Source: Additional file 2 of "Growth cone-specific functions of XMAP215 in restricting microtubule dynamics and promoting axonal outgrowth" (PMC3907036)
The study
The authors lower XMAP215, a protein known from in vitro work as a microtubule polymerase, in Xenopus laevis embryos with an antisense morpholino (about 70% knockdown). They culture neural tube explants on laminin and use live imaging to test what XMAP215 does in axon outgrowth and microtubule behaviour.

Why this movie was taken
It compares growing microtubule ends in two living growth cones, labelled Control (left) and XMAP215 KD (right). Both express EB1-GFP, which binds growing microtubule plus-ends and appears as bright moving spots (comets); the dimmer diffuse signal helps show the cell outline. Greyscale spinning-disk confocal images, 60x lens, at room temperature, about 18 h after plating. 27 frames, about 2 s apart, printed clock 0 to 52 s. No scale bar is visible in the frames supplied. The two panels are different cells, differing in shape and size.

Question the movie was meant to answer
How do the number, appearance, paths and movement of EB1 comets compare between control and XMAP215 knockdown growth cones?

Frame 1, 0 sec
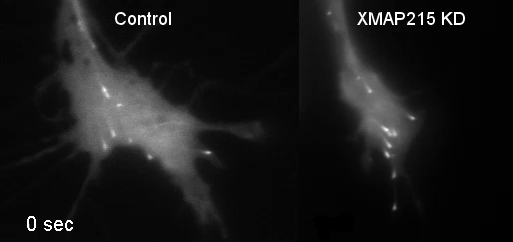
At the end of each axon, the growth cone steers and extends by coupling an actin-rich periphery, with its filopodia, to microtubules that enter from the axon shaft. Those microtubules grow, pause and shrink at their plus-ends, and exploring ends can deliver material and help set direction. EB1-GFP recognises the recently added, not yet fully hydrolysed tubulin near a growing end, so each comet marks a microtubule that is polymerising; paused or shrinking ones go largely unseen. In vitro, XMAP215 speeds growth by adding tubulin at the plus-end. Simple loss of that activity would predict slower growth and perhaps shorter comets, but neurons contain other regulators that could change the outcome.

Both growth cones are already polymerising microtubules. The control cone is broad with many filopodia, and its roughly eight clear comets are scattered from the central region to the margin, one inside a side protrusion. The knockdown cone is narrower yet holds a similar number, many gathered distally and elongated along the axon's axis, with two ends lying in a thin process at the tip. Knockdown (about 70%, not complete loss) has therefore not abolished plus-end growth or EB1 binding. Speed and path cannot be read from one frame, and the difference in cone shape may be ordinary cell-to-cell variation.

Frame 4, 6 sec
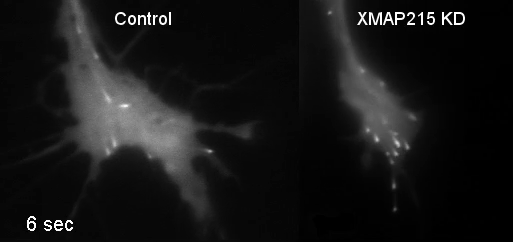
Microtubules in both growth cones keep polymerising distally, and knockdown has not obviously slowed them. In the control, comets from the axon neck and central region advance modestly toward the margin, and one turns across the cone and brightens. The end in the side protrusion hardly moves, perhaps slowed near the membrane, though its retained EB1 suggests a growing-type tip.

The knockdown cone gains growing ends as new comets appear near its neck and on one flank of the distal region, giving it more than the control. Its clustered ends spread toward the leading edge, and the trailing end in the thin process advances about as far as the faster control comets, while the one ahead nearly stalls. A proximal comet fades in place, probably a pause or catastrophe, although loss of focus is possible. Remaining XMAP215 or other regulators may sustain growth. Six seconds, two cells and uncertain matching of crowded comets cannot establish a speed difference.

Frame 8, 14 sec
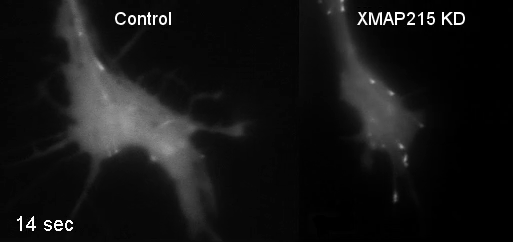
Control plus-ends lose EB1 deep in the growth cone and at its edge, though not all of them stop, while an end in the neck keeps growing. The bright central comet fades almost in place, which suggests pause or catastrophe. The mid-cone comet instead moves on as far as in the previous interval while its signal falls to about a quarter, and two at the concave margin weaken but stay visible. Filopodia and cell edges remain as sharp as before, so defocus of the whole field is unlikely; these ends may carry smaller EB1 caps or tilt out of the optical plane. The comet in the side protrusion dwindles as that protrusion swings against the distal lobe, probably a stalled end losing its cap.

In the knockdown cone, two comets travel in file along one flank, covering slightly more distance than the control's neck comet, and others appear in the axon shaft. Its distal cluster thins as ends reach the margin. In the thin process, the leading comet moves back toward the trailing one between 10 and 14 s, faster than the nearby ends grow, and the visible tip of the process withdraws with it. Process shortening or microtubule sliding probably carries this end, since depolymerisation should strip its EB1. Sustained advance here argues against a simple polymerase-loss slowdown, in this one cell.

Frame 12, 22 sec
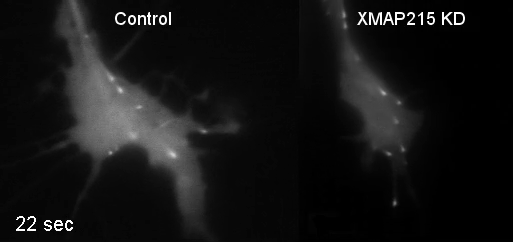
Polymerising ends brighten again across the control growth cone. The mid-cone comet regains EB1 on an unbroken path, so its microtubule kept growing through the dim phase. Between 14 and 20 s new comets also become clear in the neck, near the concave margin, at the base of the distal lobe and entering a slender side process; filopodia and cell edges are no sharper than before, so new growth or rescue is likelier than a change of focus, although single ends may have tilted into the optical plane. The comet in the process keeps advancing along it, while the mid-cone one covers about half the neck comet's distance and nearly stops after 20 s. The protrusion that swung in has merged with the distal lobe by about 16 s and widened it.

In the knockdown cone, a flank comet covers about the same distance as the control's neck comet in 8 s, and the one ahead slows near the margin. Another end tracks along the distal edge toward the thin process, so its microtubule probably bends or is guided there. In that process, two comets resolve to one, which creeps forward at less than half the flank comet's speed. A new comet enters from the axon and another appears mid-cone as edge comets fade. Comet numbers are now closer, and these tracks show no clear slowing with knockdown.

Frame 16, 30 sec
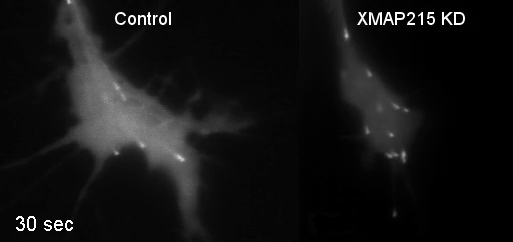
Plus-ends in the knockdown growth cone now outrun those of the control. Its neck comet, the one behind it in the axon and the faster of two flank comets each cover nearly twice the distance of the control's leading neck comet; the second control neck end creeps. The gap opens because these knockdown ends speed up while the control's neck end slows. An EB1 comet's speed adds polymerisation to any sliding of the whole microtubule, and growth-cone microtubules can be dragged rearward by coupling to actin flow (PMC4485311). Lower XMAP215 could therefore favour growth through other regulators or loosen a restraint on the lattice; one cell pair cannot separate these.

The knockdown cone also gains growing ends, one mid-cone and another on the opposite flank. At its leading edge, a fast comet closes on a slower one and almost stationary ends brighten at the thin process's base, probably hindered by membrane or actin. The end inside the process speeds up, and the visible tip of the process lengthens with it.

In the control, the mid-cone comet vanishes by 26 s and the side-process one fades soon after, while that process flares into a broad veil at about 24-26 s, suggesting actin-driven spreading just after a microtubule end had entered. The end at the concave margin keeps pace with the neck comet; the one at the distal lobe's base advances slowly.

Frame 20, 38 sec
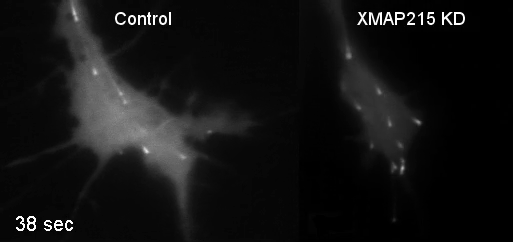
Plus-ends keep advancing steadily across the knockdown growth cone, while the control's growth is patchier. In the knockdown, the neck comet, its follower and one mid-cone end each advance by similar large steps, and a new end tracks down the opposite flank from 32 s. The faster flank end catches the slower one near the margin at 34 s, where they become one visible comet that runs on to the outer corner. The ends at the thin process's base move forward again, so their earlier hindrance was temporary; the one inside slows near the end of the process, and its dimming is partly the steady bleaching of this cell.

In the control, a comet in the axon shaft advances about four-fifths as far as the knockdown's follower and is joined by a second at 36 s, so slow advance is not uniform in this cell. Deeper in, the paired neck comets creep, a newly visible one brightens almost in place, and the end at the concave margin covers about a third of the knockdown distance. The end near the distal lobe nearly stalls and its EB1 falls by about half as that lobe narrows by nearly a third, suggesting slowing or a pause, perhaps under actin-driven retraction. Another comet becomes clear at 38 s in the side process that has spread into a veil. Local resistance could therefore explain part of the speed difference, alongside XMAP215 loss.

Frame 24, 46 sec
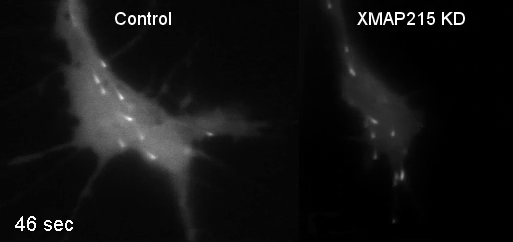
Control microtubules resume polymerising over a wide area, but most ends still creep. Between 40 and 42 s, EB1 comets appear along one flank of the neck, mid-cone and near the concave margin, bringing the control to about nine against roughly ten in the knockdown. Filopodia and cell edges show no matching gain in sharpness, so rescue or new growth is likelier than a whole-field focus shift, and comet number does not separate the two cells here.

Speed still does for some ends. The knockdown's neck and opposite-flank ends advance about twice as far as most control ends or more, including those in the control's neck. Its mid-cone end, and those entering the thin process, are only slightly faster than the control's, so the difference is not cone-wide, and only two cells are compared.

Distance does not guarantee persistence: the knockdown end at the outer corner reaches the margin, splits into weak spots and loses EB1 by 46 s, probably pausing or undergoing catastrophe there. Another fades mid-cone. The pair at the thin process's base moves into it, while the end near its tip stays almost fixed. The control's distal-lobe comet also disappears, by 42 s, as the lobe thins further, while the comet in the spreading side process brightens and stays nearly in place.

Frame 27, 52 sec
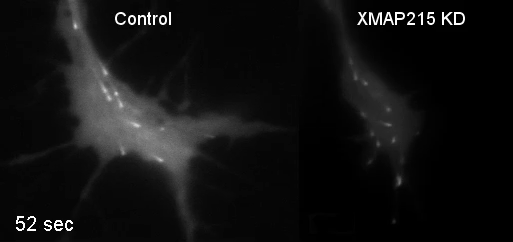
Microtubule ends speed up in the control, while those in the knockdown do not, so the gap narrows. Most control comets in the neck, mid-cone and concave margin now advance faster than in the previous interval. The knockdown's leading neck end still covers roughly twice the distance of most control ends as its comet resolves into two at 48 s, but those mid-cone and in its thin process cover control-like distances. Location, perhaps through membrane or actin resistance, therefore shapes speed alongside XMAP215 level.

Several control ends follow near-parallel paths from the neck, probably along existing bundles. Another comet appears in the axon shaft at 52 s, while a mid-cone one loses EB1 by 50 s. The side-process comet advances, then dims, as that process tapers and lengthens. In the knockdown, new ends appear behind the neck leader and along both flanks, and one mid-cone end cuts across the axon's axis. At the thin process's base, two comets become one; the end near its tip stays put yet keeps EB1, so slow growth may be offset by retrograde flow.

Across 52 s, the knockdown keeps abundant growing ends, many advancing faster than the control's without longer comets. That fits XMAP215 restraining plus-end advance here, through polymerisation or through the sliding of whole microtubules, which EB1 alone cannot separate. In fly axons, loss of the XMAP215 homologue shortens and slows comets (PMC8284659). Two cells cannot settle the difference.

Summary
Microtubules extend from the axon into the growth cone, where their growing ends explore the actin-rich margin and can help set direction. EB1-GFP marks mainly the ends that are polymerising.

At 0 s both cones hold a similar number of comets, scattered in the control and mostly distal in the knockdown. By 14 s several deep control comets have dimmed, but one keeps moving on the same path and brightens again by 22 s, so dimming did not always mean stopping. Other control comets become clear at 14–20 s. Filopodia and cell edges stay equally sharp throughout, so a whole-field focus change is unlikely.

From 22 to 38 s, knockdown neck and flank ends advance steadily, while many control ends creep and one nearly stalls at the base of the narrowing distal lobe. Comets reappear across the control at 40–42 s, and its ends speed up by 52 s. Speed also varies with location: several knockdown ends slow near the margin or process tip, and a control end in the axon shaft nearly matches knockdown speed between 30 and 38 s.

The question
The movie answers partly. Knockdown does not abolish EB1 comets. Counts are similar at 0 and 22 s and about ten each at 46 s, but higher in the knockdown at 6 and 30 s, so number separates the cells poorly. Knockdown comets are equally wide and slightly shorter; the equal width also supports equal magnification. Paths mostly run along the axon's axis in both cones, with some crossing or edge-following ends. Knockdown ends move about 1.3 to 1.6 times as fast on typical tracks, and two to three times as fast for neck and flank ends between 30 and 38 s. The gap narrows by 52 s because the control speeds up. This argues against simple polymerase loss. Faster ends without longer comets could reflect altered sliding of whole microtubules as well as altered polymerisation, since EB1 reports the sum. One cell per condition and bleaching of about 60% in the knockdown prevent a firm conclusion.

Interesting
1. The control cone reshapes. A side protrusion merges with the distal lobe by 16 s, then the lobe loses over a third of its width and its comet is gone by 42 s. A second, slender side process shortens until about 24 s, receives a comet at 16–22 s, flares at about 24–26 s, holds a comet again from 38 s and has lengthened by 52 s. Microtubule entry may support the favoured branch and loss may accompany retraction. The order is clear, the causal link uncertain. Test with actin and EB1 dual imaging and local microtubule disruption.

2. In the knockdown's thin process, a comet moves back at 10–14 s as the visible tip withdraws, moves forward with the tip until about 34 s, then nearly stops while keeping EB1. Microtubule end and process tip appear mechanically coupled. Moderately likely, though two comets merge at 14 s. Test with tubulin speckles, which separate growth from sliding, and myosin II inhibition.

3. Ends converge at that process's base from 30 to 52 s, and control neck comets run nearly parallel. Bundles or actin may guide them; moderate confidence. Test by imaging microtubule and actin lattices with EB1, then perturbing filopodial actin bundles.

